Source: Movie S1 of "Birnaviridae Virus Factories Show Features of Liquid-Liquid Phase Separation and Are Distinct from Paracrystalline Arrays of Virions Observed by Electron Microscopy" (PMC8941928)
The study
The authors examine the physical nature of the cytoplasmic virus factories of infectious bursal disease virus (IBDV) in cultured chicken fibroblasts (DF-1 cells), using live confocal imaging, photobleaching, chemical treatment and electron microscopy.

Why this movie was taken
It is the mock-treated control for a companion movie in which infected cells receive 4% 1,6-hexanediol, a compound used to test the material state of such structures. DF-1 cells were transfected with GFP1-10 and then infected with IBDV PBG98-VP1-GFP11, whose polymerase VP1 carries the GFP11 tag. The two GFP parts together fluoresce green, so green reports tagged VP1, which the authors use as a marker for virus factories. Nothing else is labelled. At 16 h post-infection, medium alone was given. Single panel; 50 z-stacks, stated as 20 s apart (the printed clock averages about 21 s), running from 0 to 17 min 5 s. How each stack is displayed is not stated. Scale bar 25 µm.

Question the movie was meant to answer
What happens to the GFP-labelled structures over about 17 min of live imaging in infected cells given medium only?

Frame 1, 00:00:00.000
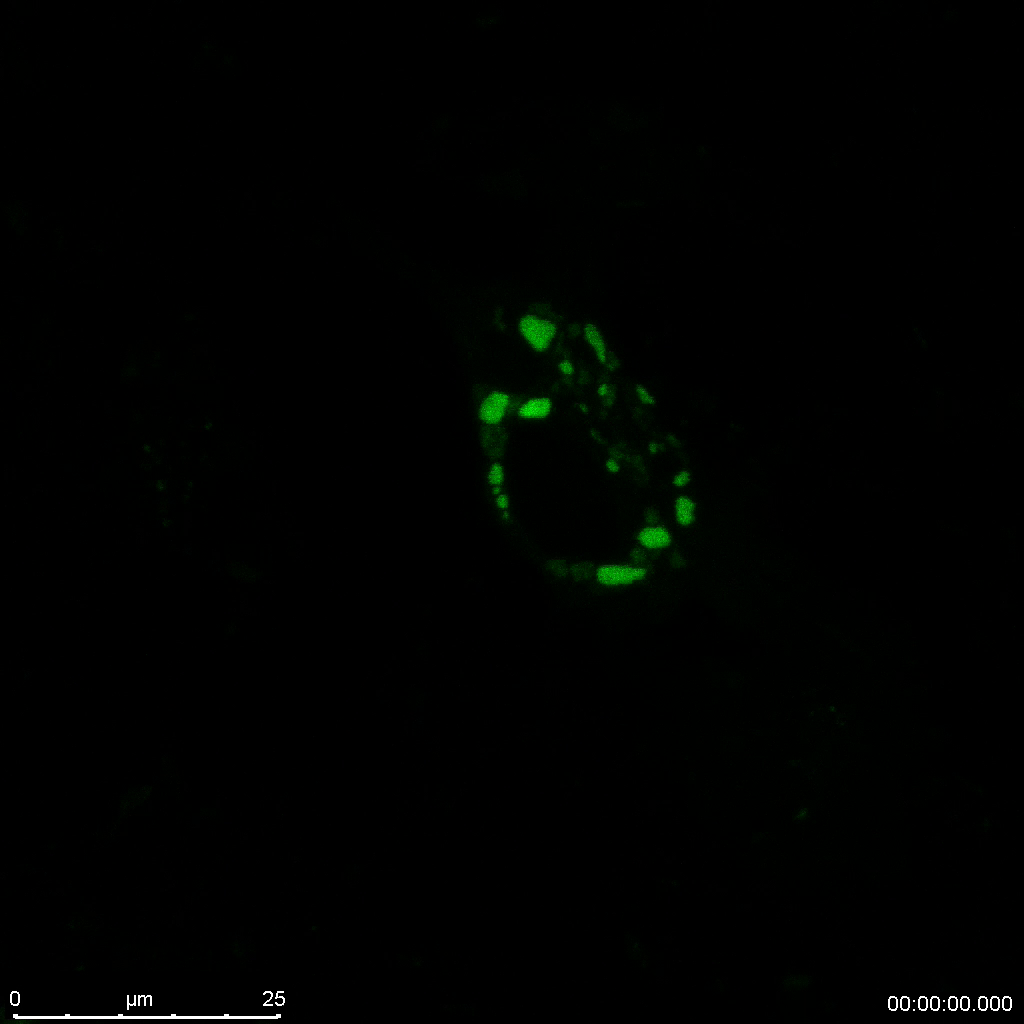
An IBDV-infected chicken fibroblast is carrying its viral polymerase, VP1, in many separate cytoplasmic factories. IBDV has a two-segment double-stranded RNA genome, and unlike other icosahedral dsRNA viruses it has no inner core in which to shelter replication (PMC3907549). From other work, the RNA-binding protein VP3 coats the genome, and VP1 is present both free and linked to the genome ends. These ribonucleoprotein complexes gather in the cytoplasm, at first on endosomal membranes, and the factories they form make viral RNA (PMC10218678). VP1-GFP11 fluoresces only after joining the cell's GFP1-10, so the signal reports tagged VP1, not RNA synthesis itself.

At 16 h, infection is well established in this cell: large VP1 bodies about 2 to 4.5 µm long, with many smaller ones, surround a VP1-free oval roughly 12 µm across, probably the nucleus. VP1 is far denser in the bodies than in the cytoplasm between them. Several bodies are elongated or angular, perhaps squeezed against the nucleus or organelles. Dimmer bodies may hold less VP1 or lie out of focus. Elsewhere only faint specks show, so neighbouring cells may be uninfected or have little GFP1-10.

The companion test uses hexanediol, which disrupts weak hydrophobic contacts. With medium alone, this control asks whether factories persist, move or fuse by themselves; one frame cannot tell whether they are liquid.

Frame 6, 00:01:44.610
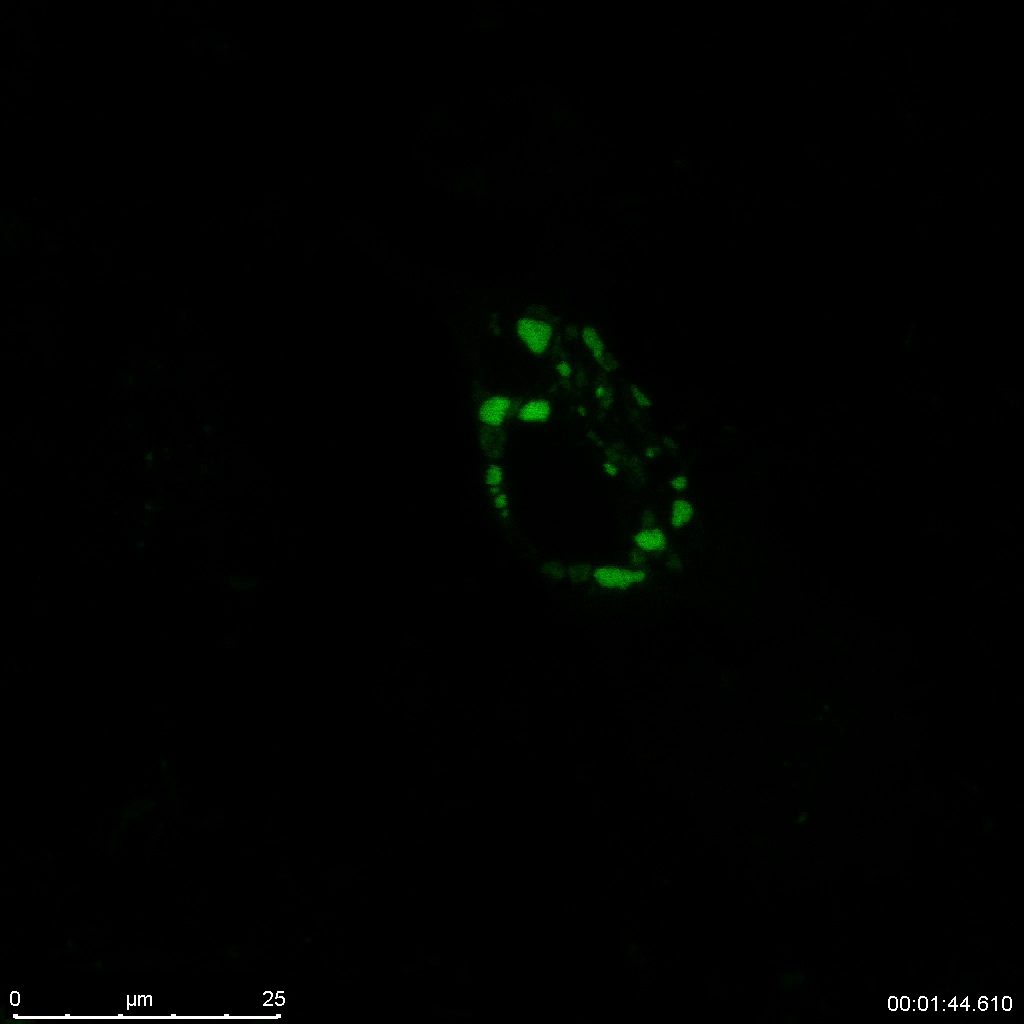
The cell keeps its VP1 factories essentially intact over these first 105 s: every large body can be followed throughout, and none clearly fuses, splits or dissolves. The bodies already lose about a tenth of their signal, but gradually and without brightening of the cytoplasm between them. Bleaching is therefore the likeliest cause, and medium alone does not visibly disperse VP1 on this timescale.

The bodies shift together by only a few tenths of a micrometre and keep their order around the presumed nucleus, which points to slight drift of the cell or stage rather than transport of individual factories. Crowding by the nucleus, organelles or cytoskeleton probably holds them in place. Some outlines change subtly: the large body beside the nucleus at the upper left becomes a little squatter, and the long one below the nucleus gains a narrower end. These could be soft bodies yielding to their surroundings, but a small focus change would look similar.

The closely spaced neighbours stay separate, which does not rule out a liquid state, since bodies that do not touch cannot merge.

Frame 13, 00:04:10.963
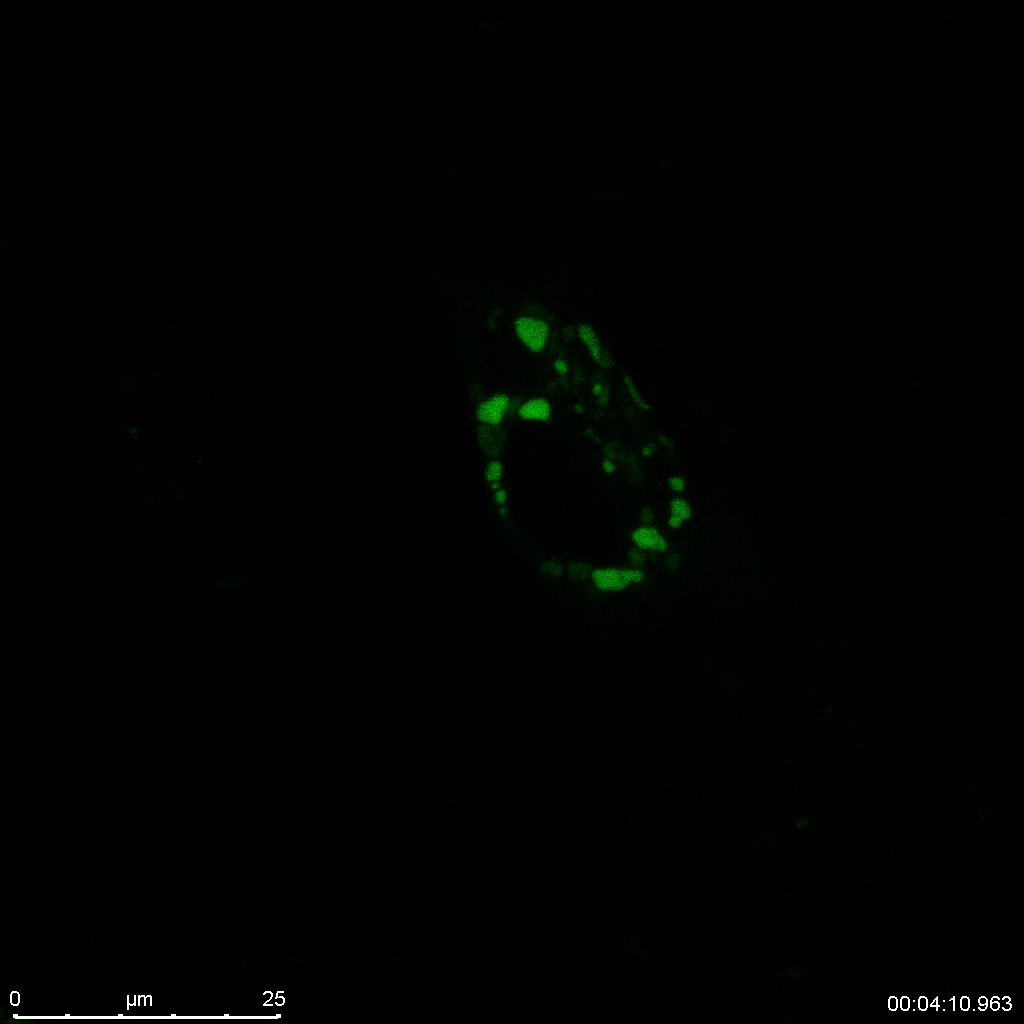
The factories are being individually reshaped while keeping their VP1. The clearest case is a small factory in the cytoplasm beyond the upper right of the presumed nucleus: it lengthens progressively from a stubby rod of about 2.5 µm into a thin, curved thread nearly 4 µm long, with most of the change done by about 3.5 min. Neighbouring factories keep their shapes, so a focus shift of the whole cell is an unlikely cause. Probably a soft body is being drawn out by moving cytoskeleton or membranes, or squeezed between organelles, although a flattened body turning edge-on could look similar.

To the right of the nucleus, one large factory gains a notch and a small lower lobe, and its neighbour becomes more slanted. The lobe could be an early pinch or a small factory pressing against it; neither separation nor merging is complete.

The other large factories stay dense and in order. Such deformability fits a liquid-like or soft gel material, but the thread's failure to round up so far suggests an outside force or slow relaxation.

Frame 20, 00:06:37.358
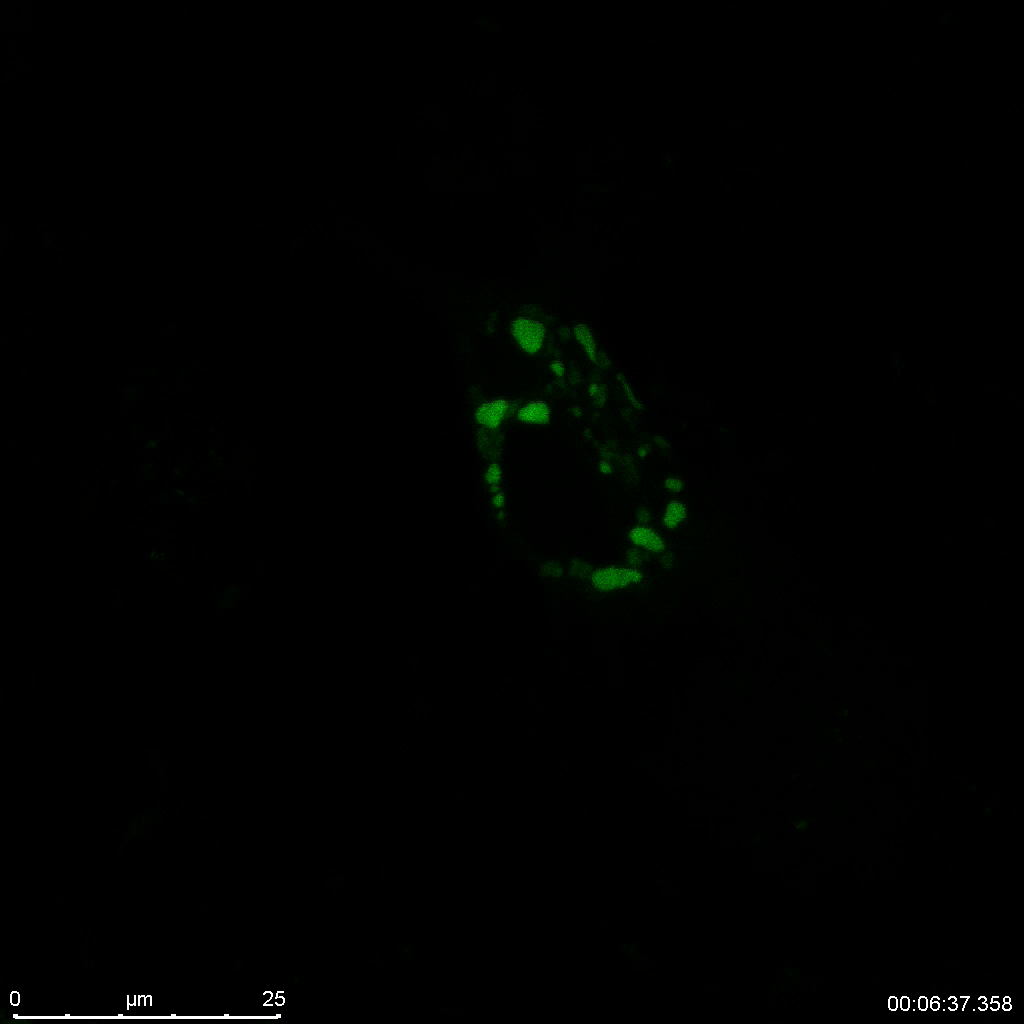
The factories are now mostly smoothing their outlines rather than breaking up. The notched factory to the right of the nucleus does not pinch off its lobe: over roughly two minutes the notch fills in, leaving a compact, bean-shaped body. That weakens the early-pinch reading, but cannot tell a retracting lobe from a small factory merging in. Its slanted neighbour becomes a cleaner oval, and the long factory below the nucleus loses a little of its step. Surface tension acting on a viscous, liquid-like material would probably smooth them this way, although rotation or a slight focus change could contribute.

The thread stays about 4 µm long, so it is probably held stretched or confined, or is stiffer than its neighbours. A slightly dimmer stretch now lies just behind its upper end, so its VP1 is no longer quite even along the strand. The factories along that side of the cell move inward by about 0.2–0.4 µm, while those on the opposite side instead slide 0.2–0.3 µm toward the lower end of the nucleus, suggesting a slight change in cell shape. VP1 remains concentrated in the factories, and the small bodies lined up along the nucleus stay distinct.

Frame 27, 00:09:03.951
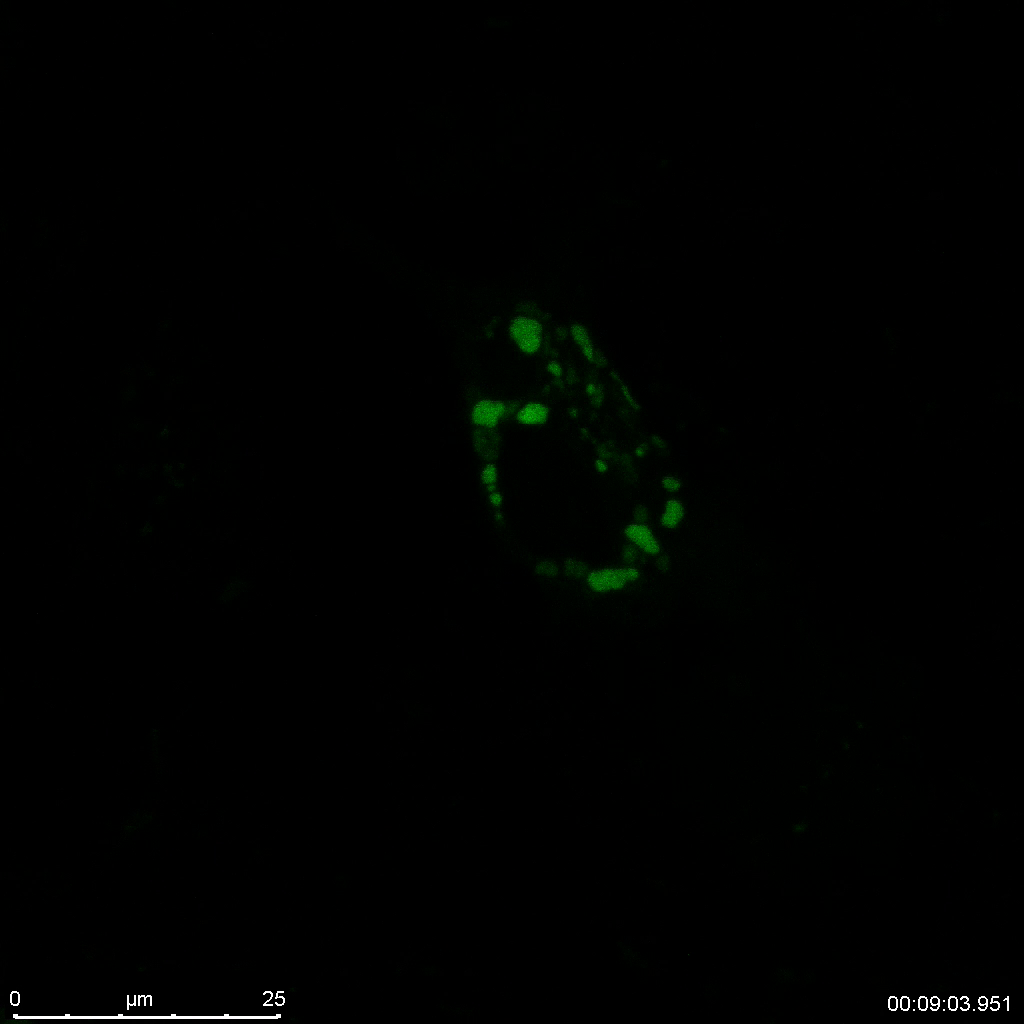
The factories keep changing shape, but no longer simply toward smoother outlines, so the smoothing in the last note was not a sustained trend. To the lower right of the nucleus, the slanted oval factory is progressively drawn into a steeper wedge with a narrow outer end. The long factory below the nucleus shows its step and tapered tip again. Meanwhile, the bean-shaped neighbour stays compact and does not form its lobe again.

The thread stays about 4 µm long but is gathering into a bead at its upper end and a thicker rod below. The strand between them falls to about half the brightness of the bead, while the rod brightens relative to the general fading. VP1 appears to be drawing away from the neck, as in a stretched liquid strand that starts to bead, although uneven tilt could contribute.

If surface tension acted alone, the large fluid bodies should keep rounding up. Renewed angularity therefore suggests that forces from the cytoskeleton, organelles or nucleus are deforming soft factories as fast as they relax, although rotation of flattened bodies could contribute. Most factories shift the same way by only 0.1–0.4 µm, consistent with slight drift. No large factory clearly fuses or splits, and after 9 min in medium VP1 is still concentrated in the same bodies.

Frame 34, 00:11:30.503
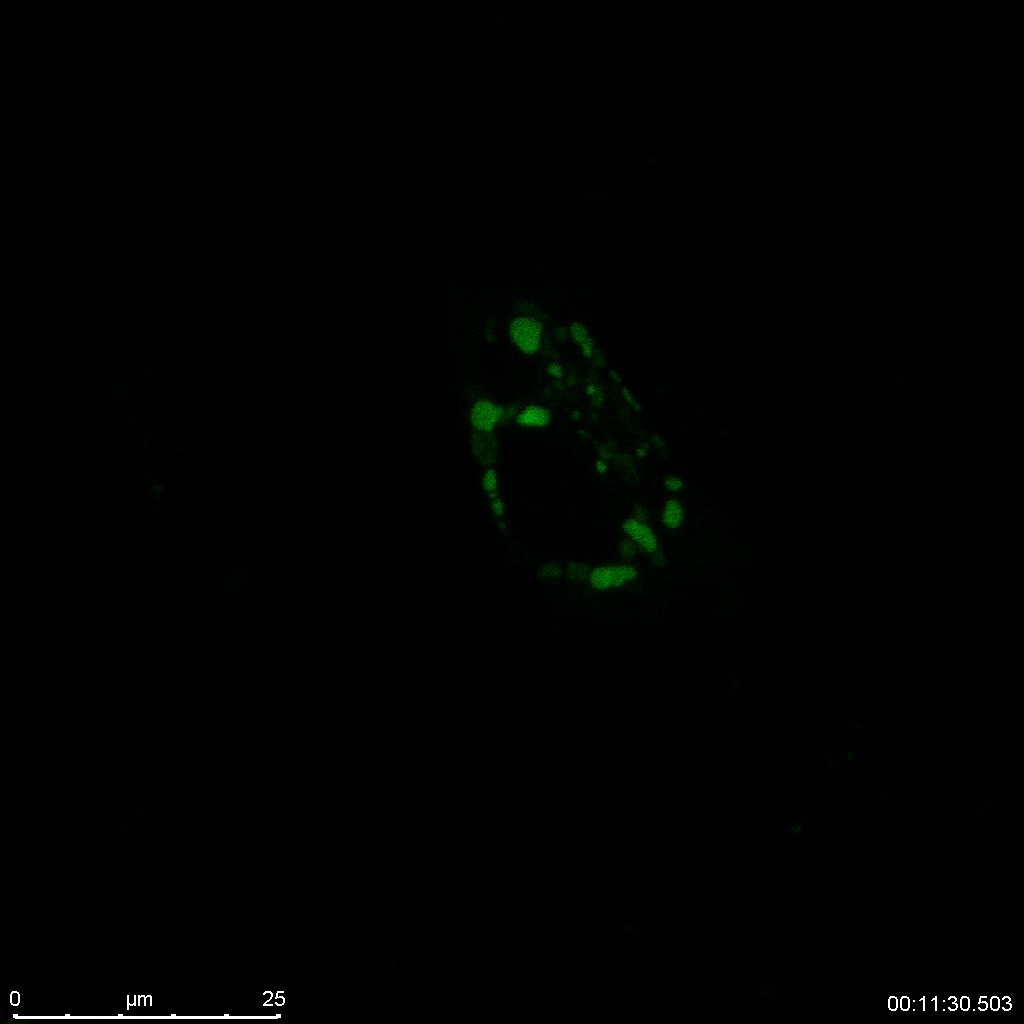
The factories keep yielding locally without dispersing their VP1, and the clearest changes are in the thinnest one and in the left perinuclear row. The thread beyond the upper right of the nucleus probably breaks: its neck keeps fading until about 10.5 min, leaving a rod of roughly 2.5 µm and a separate bead in line with its upper end, and the gap stays open for the following minute. A stretched liquid strand would thin and pinch this way. The total VP1 signal along the line changes little and both pieces stay bright, which argues against simple loss of focus, though a bridge too thin to resolve may remain.

The small factories along the left nuclear edge move together by about 0.6 µm toward the lower end of the nucleus, keeping their order. The bright factories below and to the lower right of the nucleus move about 0.2 µm the opposite way, so stage drift alone cannot explain this; the nucleus or surrounding cytoplasm is probably changing shape.

The angular factory at the nucleus's upper left becomes rounder, its neighbour flatter, and the wedge blunter. These mixed changes again fit soft bodies under local forces. No large factory clearly fuses or dissolves.

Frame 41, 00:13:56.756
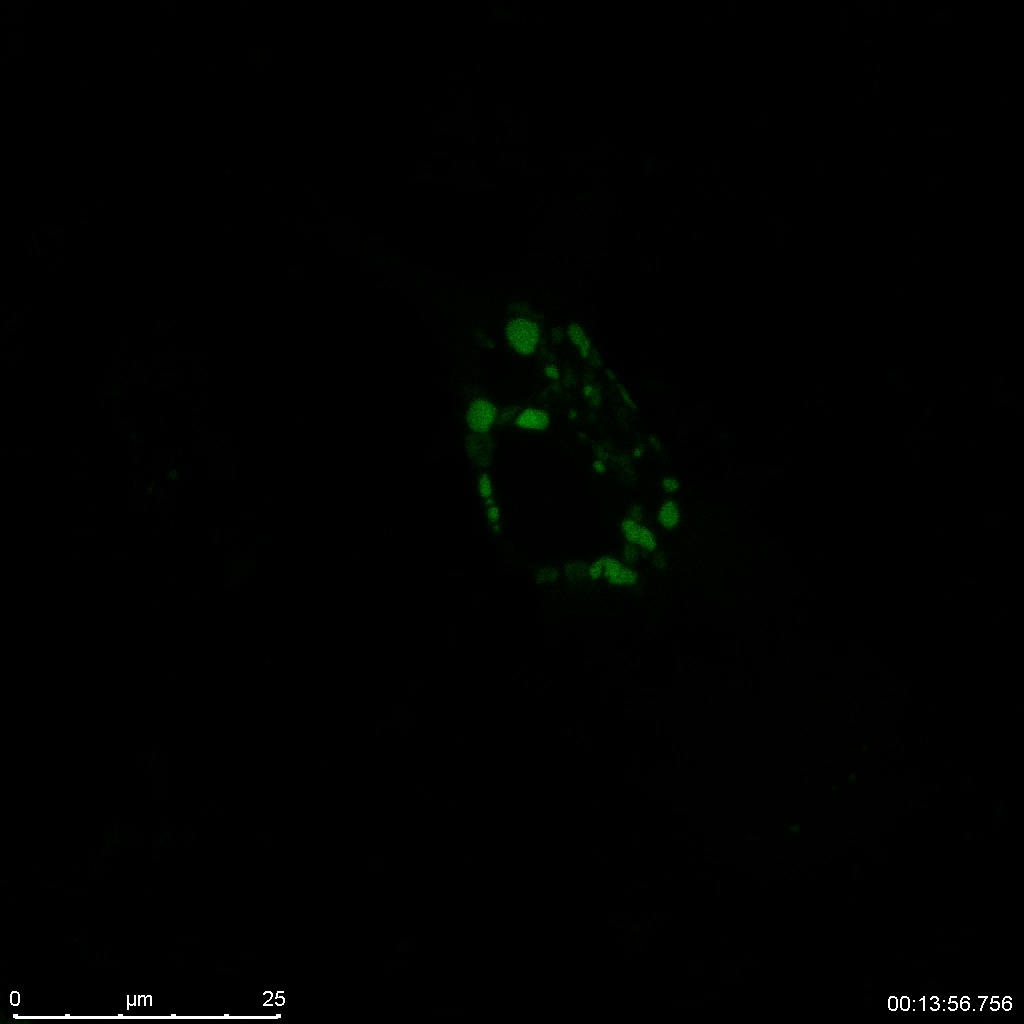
The large factory below the nucleus is being bent and indented without breaking. It first straightens, losing its step by about 12 min. A notch then opens on the side facing away from the nucleus and deepens from about 13 min, leaving an arched body with one end raised toward the nucleus and still joined across the top. Surface tension alone would not carve such a notch, so an unlabelled organelle or cytoskeletal bundle is probably pressing into soft material, although tilting of a lobed body could contribute. The neighbouring wedge also gains a slight waist, but neither divides.

The left perinuclear row slides about another 0.6 µm toward the lower end of the nucleus while the factory below edges upward by about 0.4 µm, supporting local change in the nucleus or cytoplasm. The factory at the nucleus's upper left rounds further, and the topmost factory, away from the nucleus, also loses its corners. The bead and rod left from the thread stay in line but separate, with only a trace of signal between them, which supports a lasting split. VP1 stays concentrated in the factories after 14 min in medium.

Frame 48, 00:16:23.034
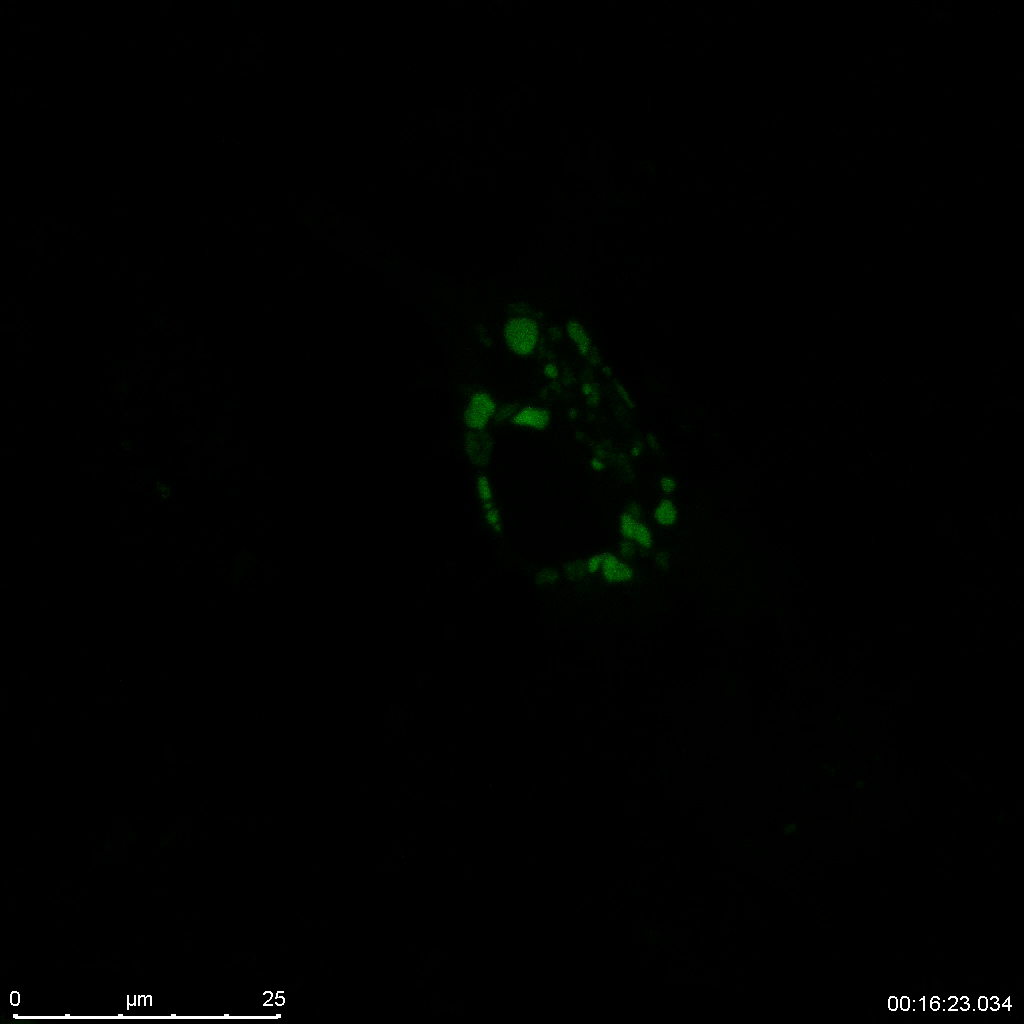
The large factory below the nucleus comes close to dividing and then draws back together. As its notch narrows to a cleft, the bridge to the small raised lobe is weakest at about 14.6–15.3 min, with roughly half the brightness of the lobe, and strengthens again over the next minute. The outer lobe meanwhile shortens and thickens into a compact body. This looks like soft material partly relaxing while something still pinches it, although tilt could mimic part of the change, and the cleft has not closed. The neighbouring wedge keeps its waist without dividing.

The factory at the nucleus's upper left reverses its rounding and becomes taller and slanted, while the factory beside it sharpens toward one end, so local forces still compete with surface tension. The left perinuclear row slows, sliding only about 0.3 µm. Its two main bodies keep their spacing; only the lowest pair becomes harder to separate, and a merger is not clear.

The bead left from the thread edges outward along the same line by about half a micrometre, and the rod's upper end extends after it, but a gap remains. After more than 16 min in medium, VP1 remains concentrated in persistent, deformable factories.

